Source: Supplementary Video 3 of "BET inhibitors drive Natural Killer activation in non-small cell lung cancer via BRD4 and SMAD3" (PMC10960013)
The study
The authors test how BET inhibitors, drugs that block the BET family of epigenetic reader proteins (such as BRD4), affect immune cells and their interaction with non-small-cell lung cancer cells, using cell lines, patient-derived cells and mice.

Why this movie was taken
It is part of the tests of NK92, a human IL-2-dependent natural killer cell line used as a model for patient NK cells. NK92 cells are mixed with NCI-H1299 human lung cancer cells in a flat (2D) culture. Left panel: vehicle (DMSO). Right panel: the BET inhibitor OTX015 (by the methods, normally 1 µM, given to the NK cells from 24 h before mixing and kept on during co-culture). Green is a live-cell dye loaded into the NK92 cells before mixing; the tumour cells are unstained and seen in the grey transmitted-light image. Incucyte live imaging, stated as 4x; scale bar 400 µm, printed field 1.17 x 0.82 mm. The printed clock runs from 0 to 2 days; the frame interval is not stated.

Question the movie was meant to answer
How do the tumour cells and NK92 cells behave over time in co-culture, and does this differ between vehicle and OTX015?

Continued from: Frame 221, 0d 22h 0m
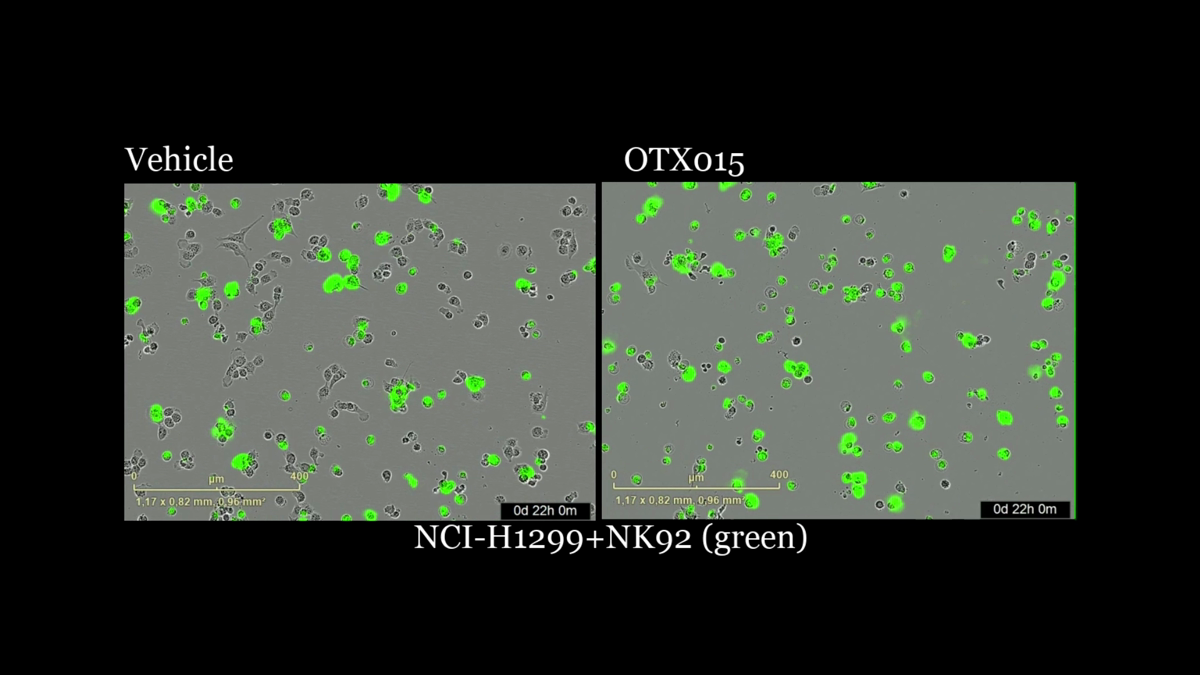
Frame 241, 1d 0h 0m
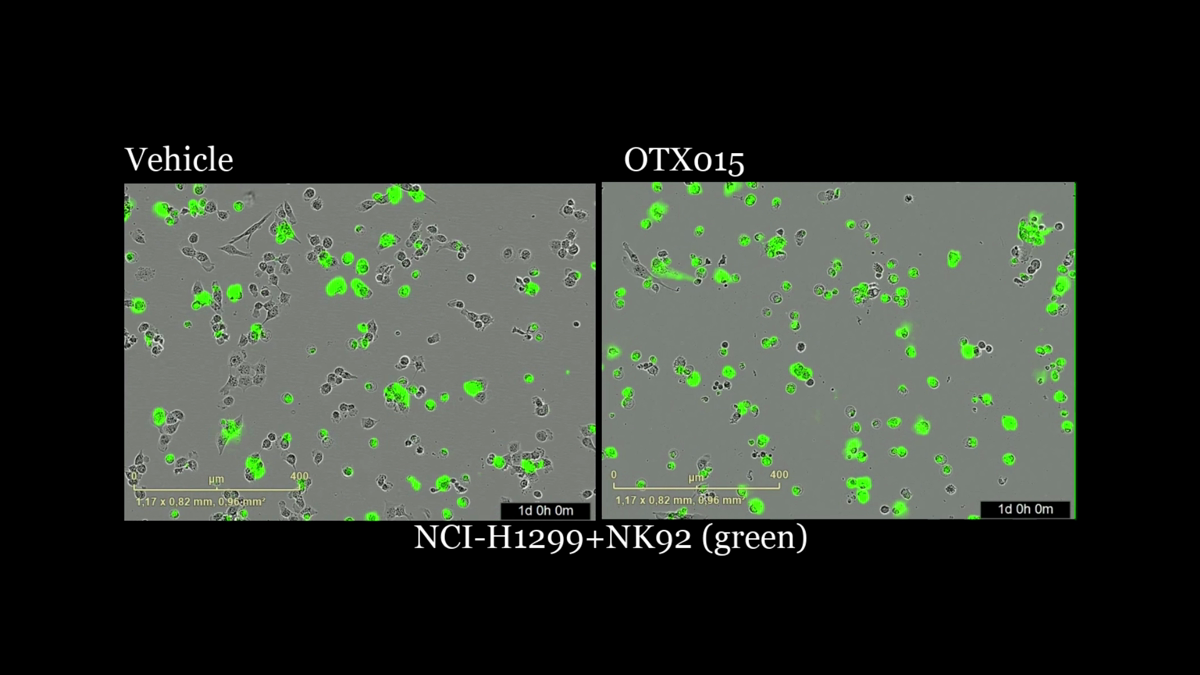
The strongest spreading yet seen with OTX015 now occurs at a site of heavy contact with dyed cells. A ragged H1299 cell beside a large bright clump lengthens into a spindle, while the dyed clump stretches into a streak roughly 100 µm long beside it. That is far too long for one rounded NK92 cell, so either NK cells are strung over a spreading tumour cell or a tumour cell has taken up dye. Either way, this treated tumour cell still adheres and protrudes.

Elsewhere in the treated field, several separate dye-positive cells are replaced by a large lobed clump beside dark tumour cells. Some of those cells began unstained and gained dye where they sat, so this is not simply NK92 cells joining one another: a motile cell, tumour or NK, has probably gathered dead cells together with NK cells, though a drifting clump could have joined. Most other dye-positive round cells have not moved since early in the movie, as detached or dead cells held on the surface would not.

In vehicle, the stellate pair near an NK clump elongates, one group flattens into a patch, and pointed tumour edges emerge beneath another clump, while other spread cells shorten. NK contact still coexists with active tumour protrusion.

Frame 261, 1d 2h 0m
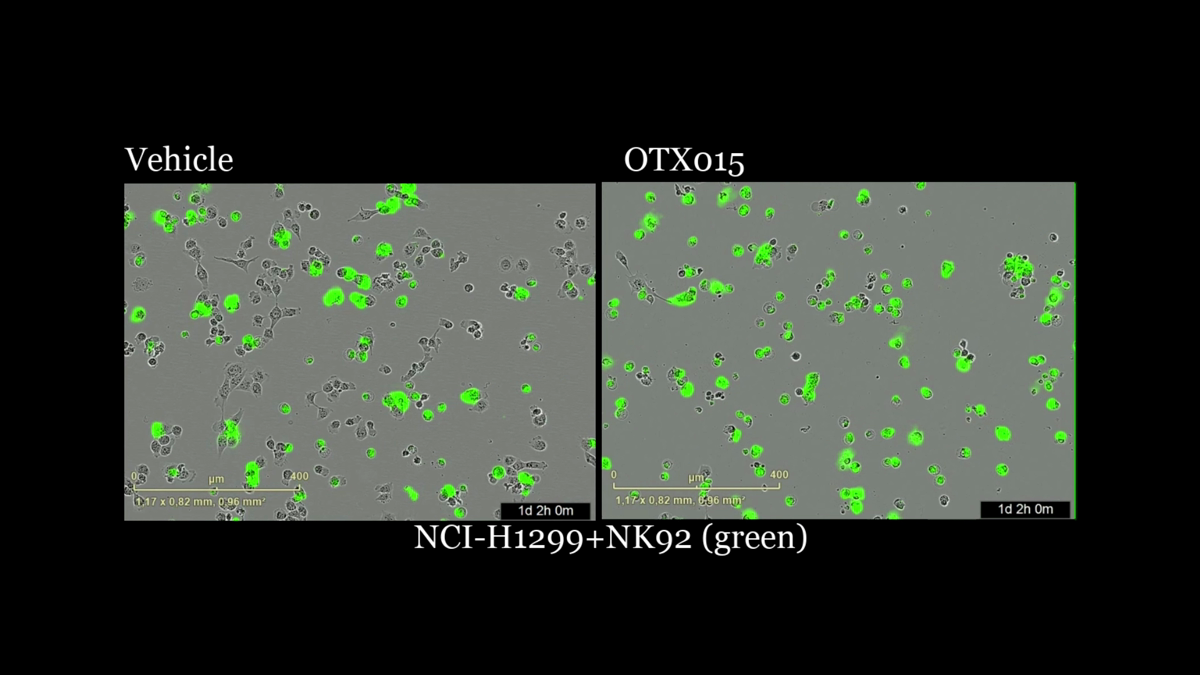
Motile cells under OTX015 are gathering dyed and dark cells into a tight mixed aggregate. The large lobed clump formed by 24 h moves roughly 60 µm relative to its surroundings, rounds up over the ragged H1299 cell below it, and ends ringed by dark, compact cells. Because some of its members had gained dye in place and never moved by themselves, an adherent tumour cell or active NK92 cells probably pull it together through adhesion and contraction, though drift could help. The ringed cells could be contracted or dying. Elsewhere, a treated clump swings its attached dark cells through about a quarter turn, so they stay bound.

The dyed streak shortens into a teardrop beside the spindle-shaped tumour cell, which keeps a long, thin process toward it. Contraction explains this, leaving dye uptake and NK cells riding on a tumour cell both possible.

In vehicle, the stellate pair contracts while other H1299 cells open into branched spindles, and a flattened patch extends a process toward an NK clump. Their shape cycling continues without clear clearance.

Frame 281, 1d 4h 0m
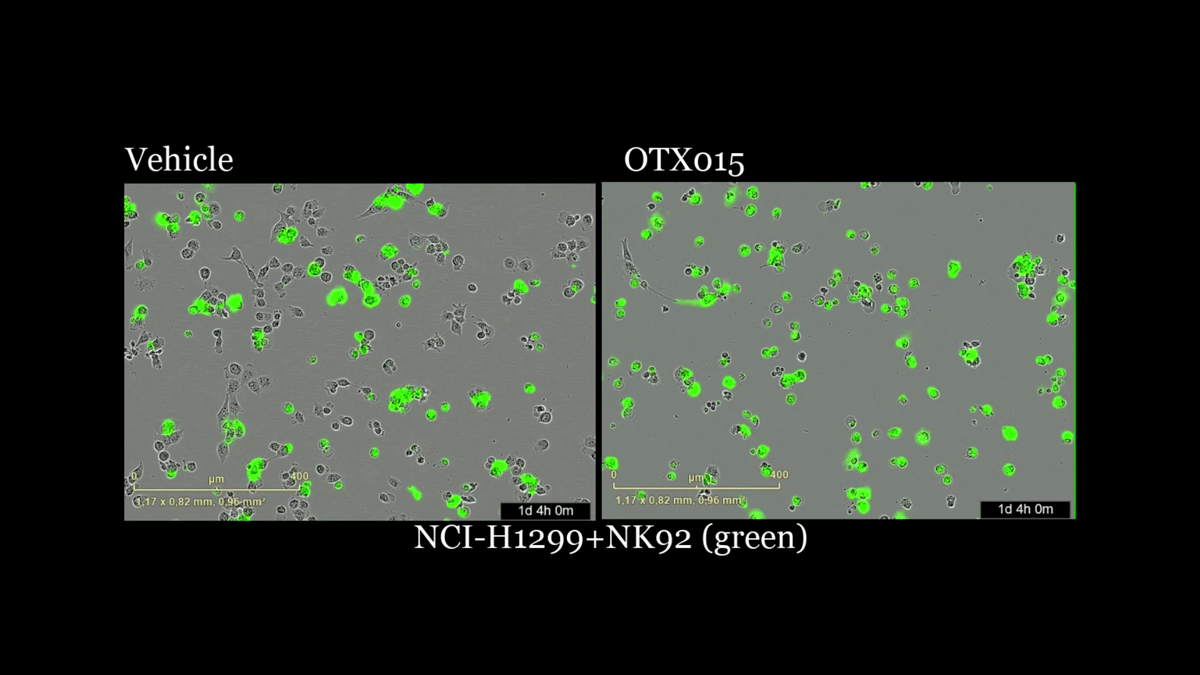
One OTX015-treated contact looks death-like, but it is not decisive. A single dark, round cell sat against an elongated dyed clump. The clump has turned and moved away from that spot, and a knot of three or four much smaller dark bodies lies against it. Granzyme-driven apoptosis could break a target up this way. However, similar knots of small dark bodies were already present elsewhere in this field from 22 h, and the original dark cell could be hidden by the clump, so a knot may simply have arrived. Such knots could be apoptotic fragments or small, undyed NK92 cells sticking together. Two other treated clumps also mix more closely with dark cells, so contact keeps increasing.

Killing is still not uniform. One H1299 cell in the central dyed group flattens into a broader, thin sheet, and the spindle-shaped tumour cell lengthens. The dyed teardrop stretches again into a tapered tail that meets its process, which makes uptake of dye by a spread tumour cell more plausible, though unproven.

In vehicle, several branched or spindle-shaped cells contract while another group opens into a stellate shape. Two large NK clumps become ragged among unstained cells, yet tumour cells remain plentiful.

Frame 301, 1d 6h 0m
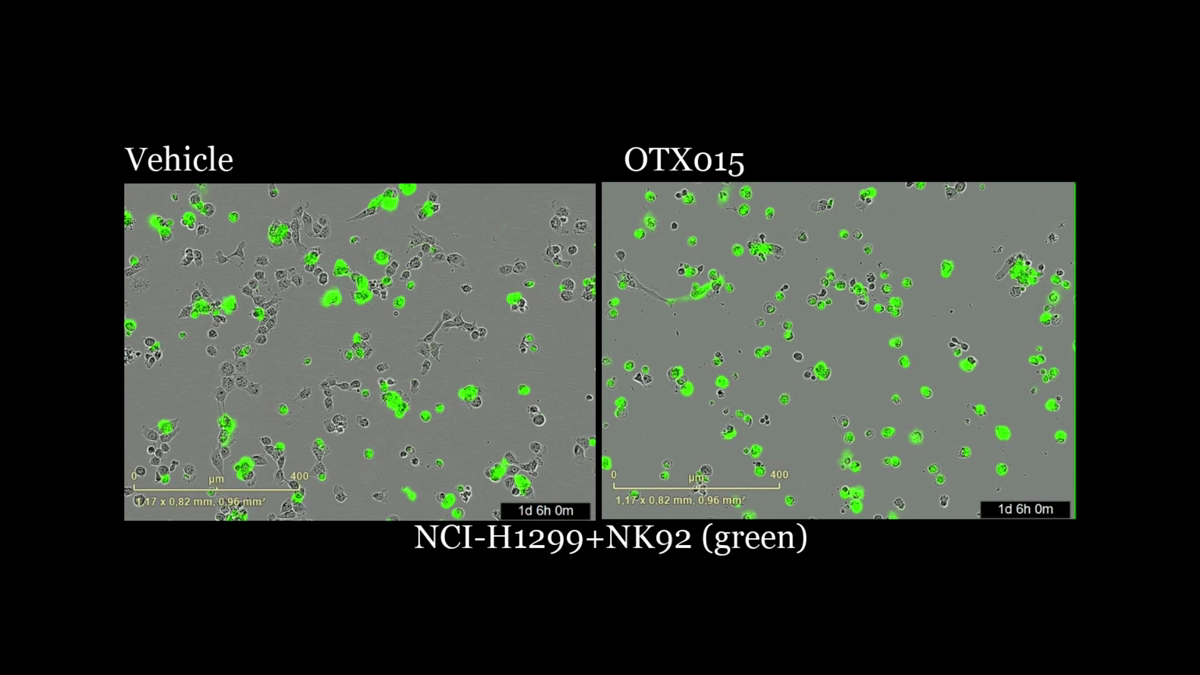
The vehicle H1299 cells are linking into larger networks, and NK92 contact is not preventing it. Two stellate groups joined by a thin bridge become a continuous branched network, while other tumour cells form chains, some touching NK cells. Protrusion and cell–cell adhesion probably drive this. A cluster of small, round dark bodies beside one NK clump could be apoptotic cells or undyed NK92 cells, and tumour cells remain abundant.

With OTX015, a broad process extends from the large mixed aggregate and tumour cells around another clump spread outward, so at least some of the compact, ringed cells I thought might be dying were still alive. The spindle-shaped tumour cell's process thickens where it meets the dyed streak; this strengthens dye uptake or transfer as an explanation, without excluding attached NK cells.

The clump beside the suspected fragments rounds up and shifts roughly 95 µm, and a dark cell of about the original size lies against it again. A free knot of three small bodies now sits more than 100 µm from the old site. The target was therefore probably hidden rather than broken up, and the small bodies travel as a group. Dark cells also separate partly from another clump: treated contacts can loosen too.

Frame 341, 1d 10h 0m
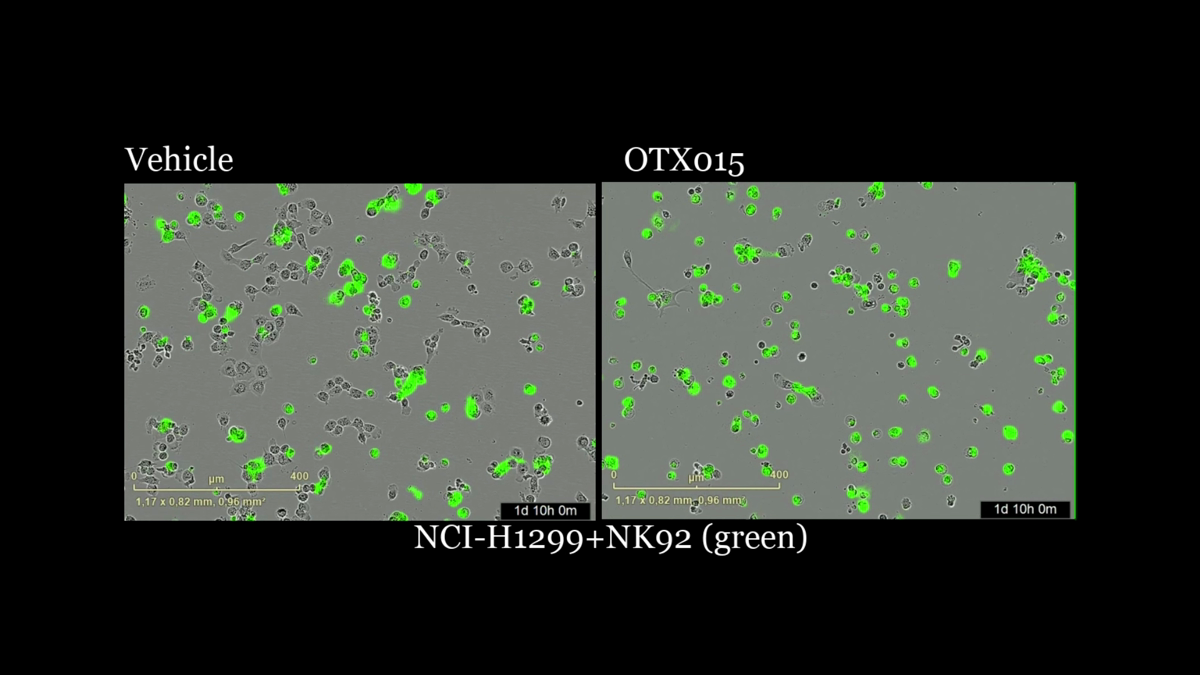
Under OTX015, motile cells now carry off cells that had been still since the start. Three round bodies, dyed or ballooned, that had kept one place are gathered with a dark cell into a cluster by 32 h, and the cluster has moved roughly 80 µm by 34 h. Immobile remnants do not do this alone, so an adherent tumour or NK cell is probably dragging them.

The dyed streak breaks up by 32 h. By 34 h a branched, almost unstained tumour cell lies near its former site, with a long process toward another tumour cell, while dyed cells sit in a rounded group beside it. This weakens the dye uptake I favoured at 30 h: dyed cells strung along a tumour cell, then detaching, fits better, although faint dyed patches remain. Between 32 and 34 h, two other treated clumps form streaks beside elongated tumour cells, probably through shared adhesion and tumour traction. The large mixed aggregate exchanges its broad process for a thin tumour sheet.

In vehicle, the branched network splits by 32 h and leaves shorter chains, so its links were temporary. A neighbouring patch flattens until its nuclei stand out, a sign of firm adhesion. Small dark bodies persist among NK cells, but tumour cells remain plentiful.

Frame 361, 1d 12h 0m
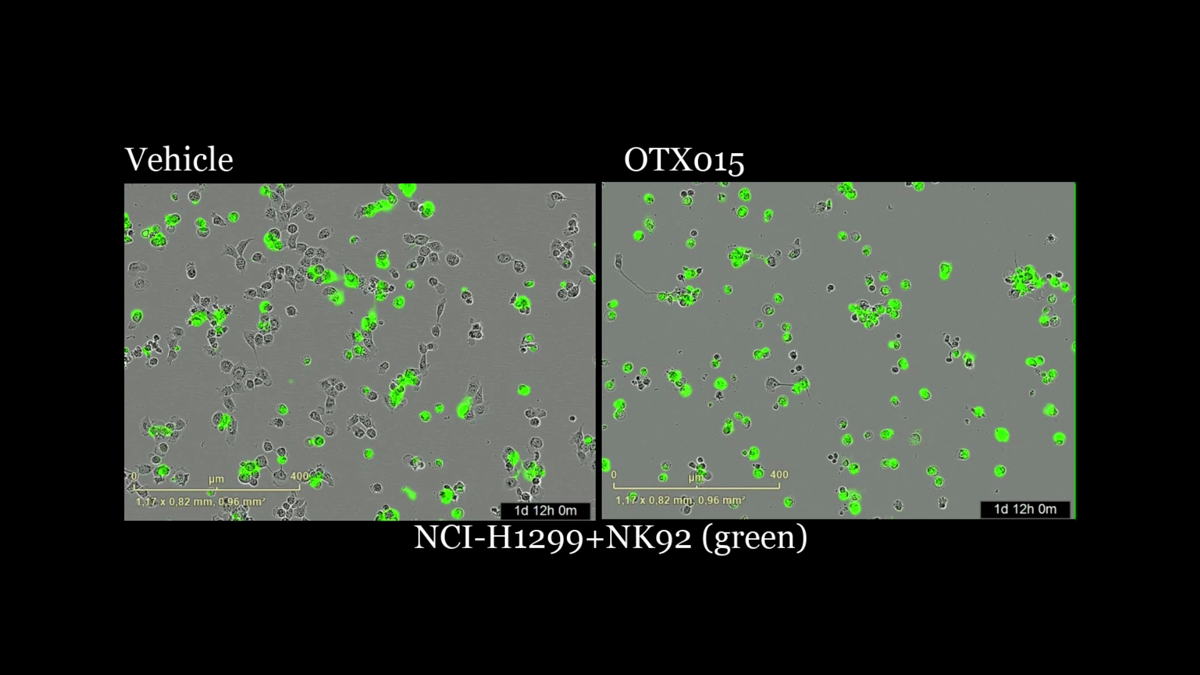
The OTX015-treated cells are pulling together into tighter mixed aggregates. In the central group, dyed cells that were strung out at 34 h move roughly 60–110 µm onto a flattened tumour cell and form one compact cluster around dark cells. They include the bodies gathered earlier after sitting still for more than a day, so the force probably comes from the adherent tumour cell or from live NK cells among them, not from each dyed cell crawling. A large aggregate nearby loses its thin tumour sheet and rounds up, and the rounded dyed group closes onto the branched tumour cell. That cell's broad outline disappears, but its long process remains and now runs straighter, as if under tension. One dyed streak also shortens into a clump, tethered to a rounded tumour cell by a thin process. Tumour actomyosin contraction, with cell–cell adhesion holding, probably reels these partners in. Attack could contribute, but earlier compact cells spread again, so this is not proof of killing. Most isolated dye-positive round cells keep their places.

In vehicle, chains shorten into compact groups while other H1299 cells elongate, and one fans out beside an NK clump. Tumour cells remain plentiful.

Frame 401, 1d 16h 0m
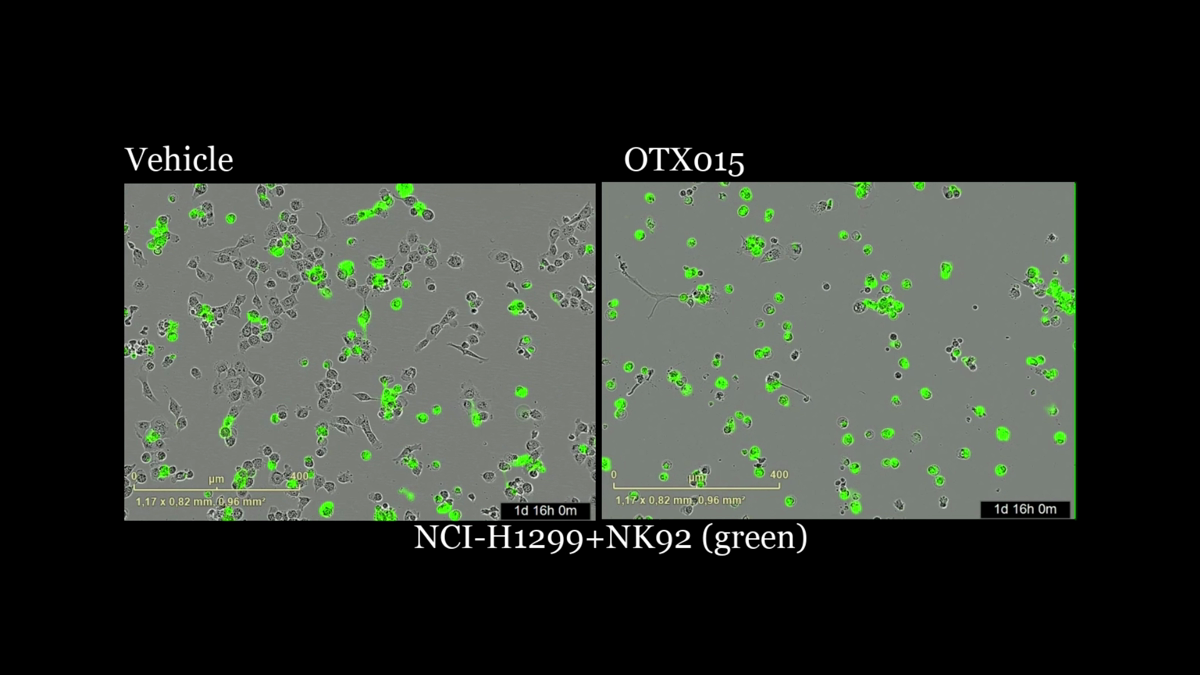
Under OTX015, the tumour cells' long processes work as both tethers and growing extensions. The rounded H1299 cell tethered to a dyed clump draws together with it by 38 h, as a contracting tether would do; a thin process on the same side is clear by 40 h. The branched cell's process stays anchored to its dyed group and forks. By 38 h the central aggregate has also swept in a neighbouring group whose cells gained dye in place during the first hours and had not moved since. Beside it, a ragged dark cell, compact and still since 30 h, becomes dye-positive by 38–40 h, a late repeat of the early death-like change. The largest aggregate splits partly: its dyed portion moves roughly 90 µm, leaving dark cells behind.

In vehicle, a chain of H1299 cells regroups and then opens into long spindles, and two tumour cells stretch pointed processes toward an NK clump. Beside another tumour cell, a dark, round cell swells into a pale, faintly dyed balloon about 36 µm wide by 38 h, and by 40 h dye concentrates in the condensed body inside it. Swelling comes first and dye follows, as a cell losing its membrane barrier would show. It could be NK or tumour, so killing remains unproven. Vehicle tumour cells remain plentiful.

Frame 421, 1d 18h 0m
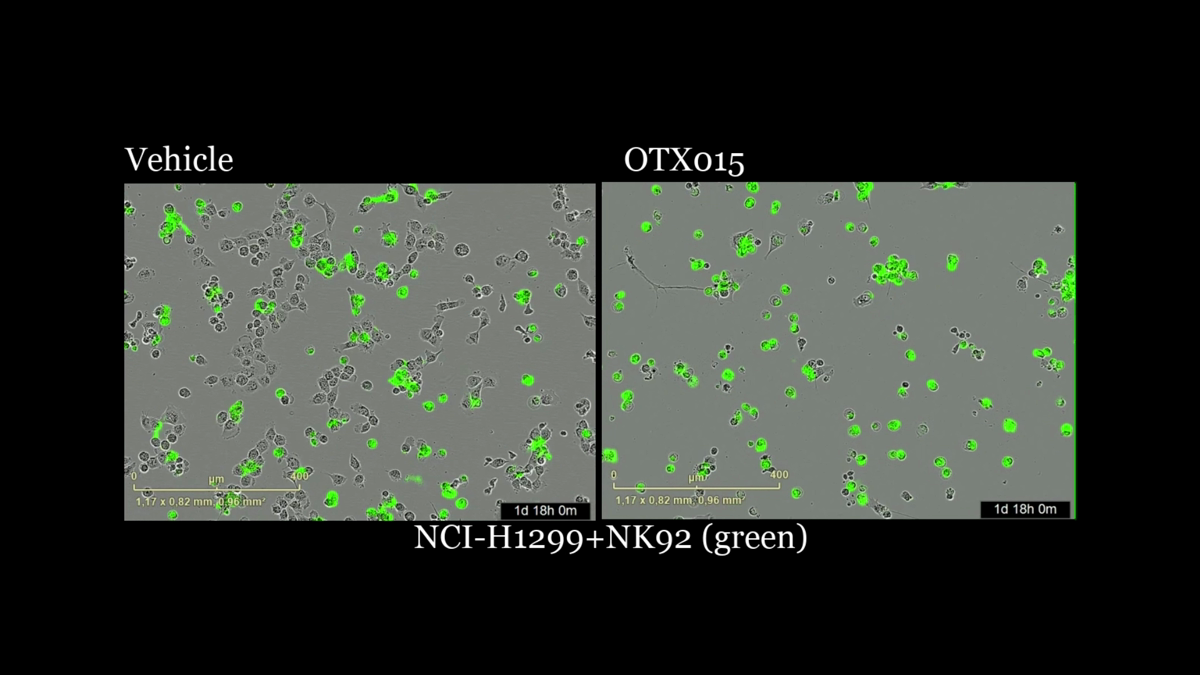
Under OTX015, the tethered H1299 cell now appears to have migrated along its own process. Its body lies about 80 µm away, near where the process tip had been, the process is gone, and dyed cells remain attached. Front adhesion followed by actomyosin contraction could pull a cell forward this way, so that process was probably a leading extension, carrying dyed cells as passengers.

Dyed cells elsewhere leave a tumour cell: a stretched clump rounds up and joins a smaller group about 60 µm away, leaving behind a tumour cell that held its place and is now elongated with one small dyed spot. Another tumour cell beside a clump separates and becomes angular. These contacts therefore end without obvious death. The branched cell keeps its long process but loses a fork.

In vehicle, long spindles shorten while other H1299 cells regroup into chains and spread around an NK clump. The pale balloon shrinks, leaving a small, round body filled with dye beside the same tumour neighbour, which stays well spread. This completes a death-like sequence for one cell whose type is uncertain, and shows that dye can come to mark a dying cell. Tumour cells remain plentiful.

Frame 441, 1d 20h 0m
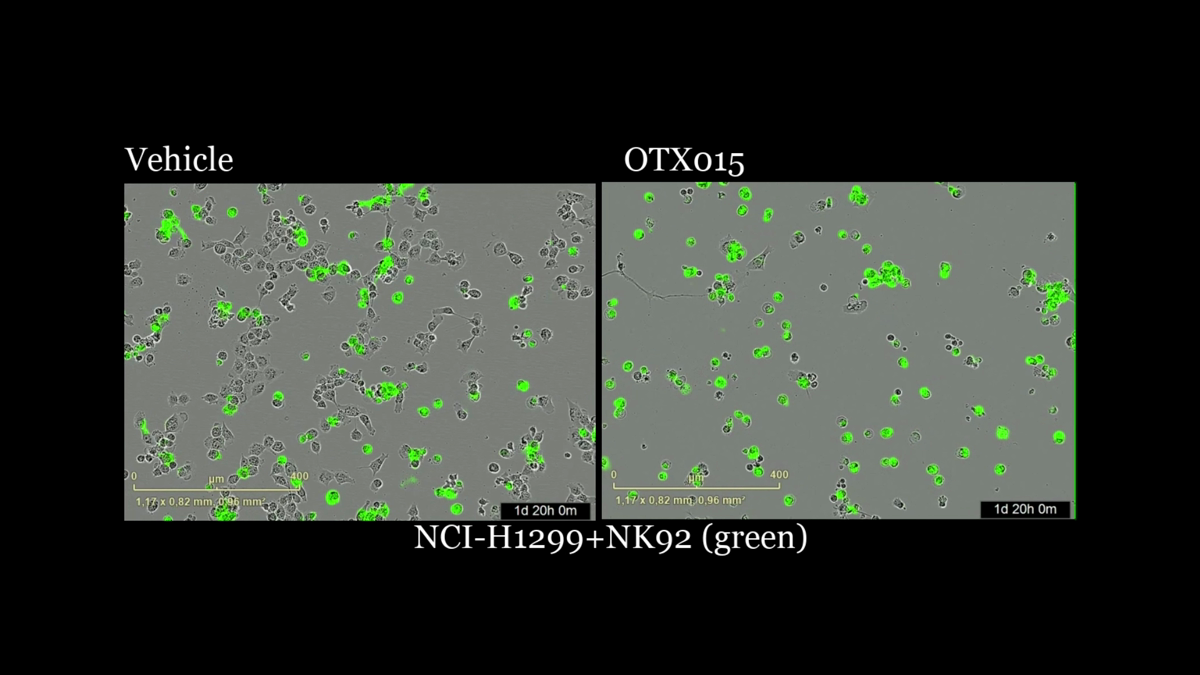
Spreading and contraction continue side by side under OTX015, showing that some treated tumour cells stay motile among dyed cells. The angular H1299 cell that had separated from a clump lengthens into a spindle. A ragged, fan-like tumour edge is also visible around the large clump at the field border, though some of it may simply have come into view as the field shifted. Elsewhere, the central cell left behind by its dyed partners loses its points and a small elongated cell rounds up; contraction or injury could explain either. The branched cell's long process persists. Most isolated dye-positive round cells keep their places, as they have for a day or more, which suggests that many are dead or inactive and not NK cells patrolling for targets.

In vehicle, H1299 cells form a curved chain reaching a large NK clump, which flattens and shifts toward it, while others link through long processes. Two NK groups draw roughly 70 µm closer among tumour cells, probably through cell adhesion and tumour traction. Contact still brings no clear clearance, and vehicle tumour cells remain far more numerous than treated ones.

